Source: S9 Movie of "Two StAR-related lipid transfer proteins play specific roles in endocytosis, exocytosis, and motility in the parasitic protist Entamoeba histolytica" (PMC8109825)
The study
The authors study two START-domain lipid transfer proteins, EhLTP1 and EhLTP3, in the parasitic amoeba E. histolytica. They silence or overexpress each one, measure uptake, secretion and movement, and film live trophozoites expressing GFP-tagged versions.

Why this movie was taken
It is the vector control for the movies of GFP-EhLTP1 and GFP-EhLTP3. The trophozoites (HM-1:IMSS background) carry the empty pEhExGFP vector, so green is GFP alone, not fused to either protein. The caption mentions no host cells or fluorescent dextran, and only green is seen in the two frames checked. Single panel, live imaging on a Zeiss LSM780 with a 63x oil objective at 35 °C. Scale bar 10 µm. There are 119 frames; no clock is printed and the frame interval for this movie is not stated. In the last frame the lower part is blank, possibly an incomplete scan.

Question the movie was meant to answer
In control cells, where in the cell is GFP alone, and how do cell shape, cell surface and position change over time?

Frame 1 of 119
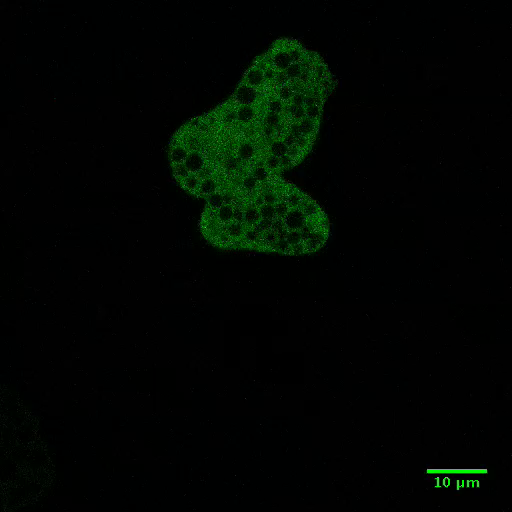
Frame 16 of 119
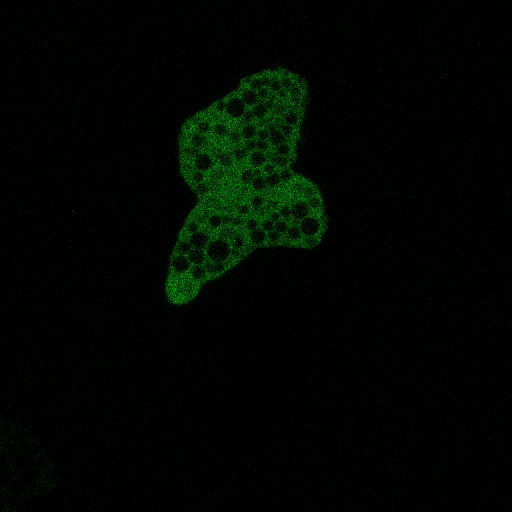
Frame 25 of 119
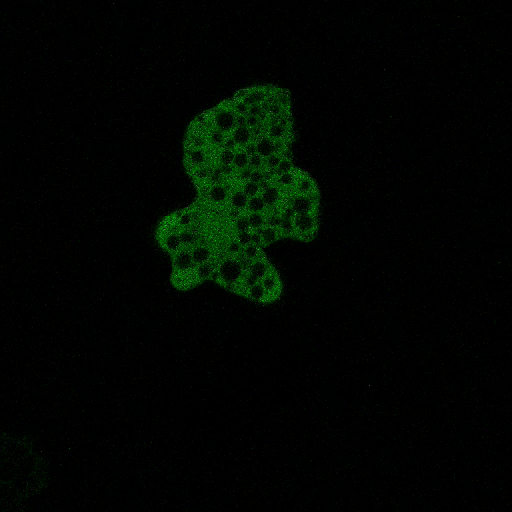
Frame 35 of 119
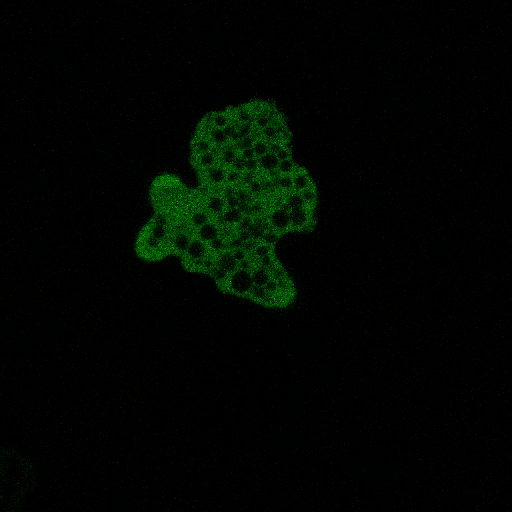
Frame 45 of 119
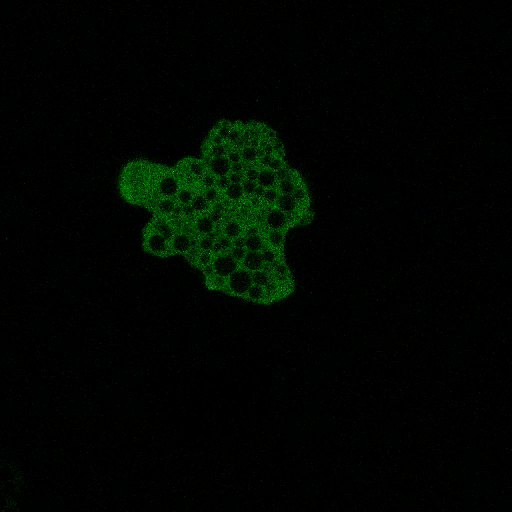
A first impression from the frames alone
Concave notches stay almost fixed in the field while the cell flows past them. In the fixed close-up, the waist notch drifts by only about 1 µm from frame 1 to 27, although the rear lobe withdraws several micrometres and outflow changes site twice. A later cleft behaves similarly: from frame 95 to 119 its apex moves about 1-2 µm while the rear margin is pulled in by roughly 8 µm, so the rear empties through a nearly stationary neck. The notes describe a waist, a cleft and a neck, but not this stationarity. In other adherent cells, concave edges can span adhesions, and a stationary constriction ring is known in some squeezing or blebbing cells. Inference: these notches may mark substrate-anchored or contractile sites that divide the cell into a draining rear and a filling front. If so, traction in this amoeba may be concentrated at a few concave points. The alternative is that a region without net flow simply keeps its outline.

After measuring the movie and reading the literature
Notches lag as an amoeba pours past
In one crawling dysentery amoeba, inward folds of the outline moved 1.5–3 µm while the cell centre moved 8–11 µm, but only one of four folds was nearly fixed, and low mobility of folds was clear in just one of three other cells.

First, what cannot be tested: adhesion, myosin and traction were not imaged, and there is one control cell. The repeat in other movies came out mostly against: a concave effect is clear in 1 of 3 cells, at short lags only.

The trophozoite moves by emptying an old lobe into new ones. Do the folds between lobes stay fixed while the cell pours past? Partly. All 4 notch walls followed moved less than the cell centre, but only 1 of 4 was nearly fixed. From frame 95 to 118 the cleft drifts about 1.5 µm while the rear margin is drawn in 8.3 µm. Vacuoles cross mid-neck at 0.68 µm per frame when the notch moves about 0.05 (frames 96–106), and the area behind drops from 294 to 93 µm². The waist sides move 2.1 and 2.8 µm by frame 27, not about 1 µm, and the waist widens. The cleft shifts 3.6 µm between frames 81 and 95, and the opposite wall of the late neck closes in. Of 14 concave tracks, 4 shift 2 µm or less.

Over the whole movie concave points move 1.10 µm per ten frames, convex tips 1.74, the centroid 1.93. Concave edge is slower than a shifted-outline null allows in this cell (0.74; null 0.84–1.45). Concave tracks outlast those of nine roughly calibrated simulations, and lateral concave edge is slower than lateral flat edge. Against this, the sharpest notches move outward on average and vary more than flat edge, mid-cell concave and flat edges move alike, and over 20 frames their chances of being still are 0.08 and 0.07. Simulated concave-to-flat ratios cover the real one.

In other cells, S8 agrees at short lags, while S4 and S1 show no clear concave effect. The longest S1 notches do lag the centroid; those in S4 do not clearly do so. Scales and intervals there are uncertain.

The best reading, inferred, is ordinary streaming movement in which flanks move little until the rear arrives. Anchored notches or a contractile ring are neither shown nor excluded. The source passages and S7 Fig that were read use this movie only as a control and do not mention notches; the other figures are known by caption. Nearest is PMC3305346: side bumps of adherent Dictyostelium are stationary on the substrate, near contact sites. Similar bumps act as "feet" or stay put as the cell advances. Those are convex. Streaming in E. histolytica is already described. What remains is a modest single-cell case of a known kind.

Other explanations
1. Pure geometry of a randomly deforming outline (about 20%). For: 9 simulated runs give concave/flat ratios of roughly 0.65–1.2, covering the real 0.81. Against: shorter concave lifetimes; shift null passed in this cell. Most runs moved more than the real cell and lost fragments.
2. Notches as anchored adhesion sites (about 8%). For: cleft drift of about 1.5 µm while about 200 µm² drains past; lateral concave edge slower than flat. Against: 3 of 4 notch walls drift more, sharpest notches fill in, 2 of 3 other cells show no clear effect. Adhesion not imaged.
3. Actomyosin constriction ring (about 3%). For: neck narrows late. Against: the waist widens, only one late wall is still, narrowing accompanies rear emptying. Myosin not imaged.
4. Artefact of drift, focus or segmentation (about 4%). Against: no duplicates, steady area, contours follow the edge. No fixed fiducial, so slow stage drift cannot be fully excluded.

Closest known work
Nearest: PMC3305346 (passages read), Dictyostelium: curvature peaks at the sides of adherent cells are stationary relative to the surface and lie near contact-region peaks; they travel in non-adherent cells. Same: outline features fixed in the lab frame as the cell passes. Differs: convex peaks, another amoeba, contact imaged. Left as new: only the description of concave features in one E. histolytica cell, with incomplete repetition.
PMC3212573 (passages read): old pseudopods become side bumps stationary on the substrate, proposed as feet.
PMC3770602 (passages read): lateral projections stationary with respect to the substratum as the cell advances.
PMC11302856 (passages read): E. histolytica on non-coated glass moves with pressure gradients and cytoplasmic streaming; adhesion structures described; notches not seen in the passages read.
PMC12140418 (passages read): E. histolytica traction on micropillars, linked to F-actin podosomes; no notch analysis seen.
Searches found no direct match for stationary notches or rings.

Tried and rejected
First random-deformation simulation moved far too much (rms 4–6 µm per 10 frames vs 1.7 real) and was discarded. The second was closer but uneven, so the circular-shift null carries the statistics. First segmentation of other movies had holes and was redone. S8 gave one convex track, too few to compare tips with notches. Drained area is single-plane, not volume. No seconds or µm/s given because the S9 interval is not stated. Not possible here: adhesion imaging, myosin or F-actin marker, traction measurement, a second control cell.

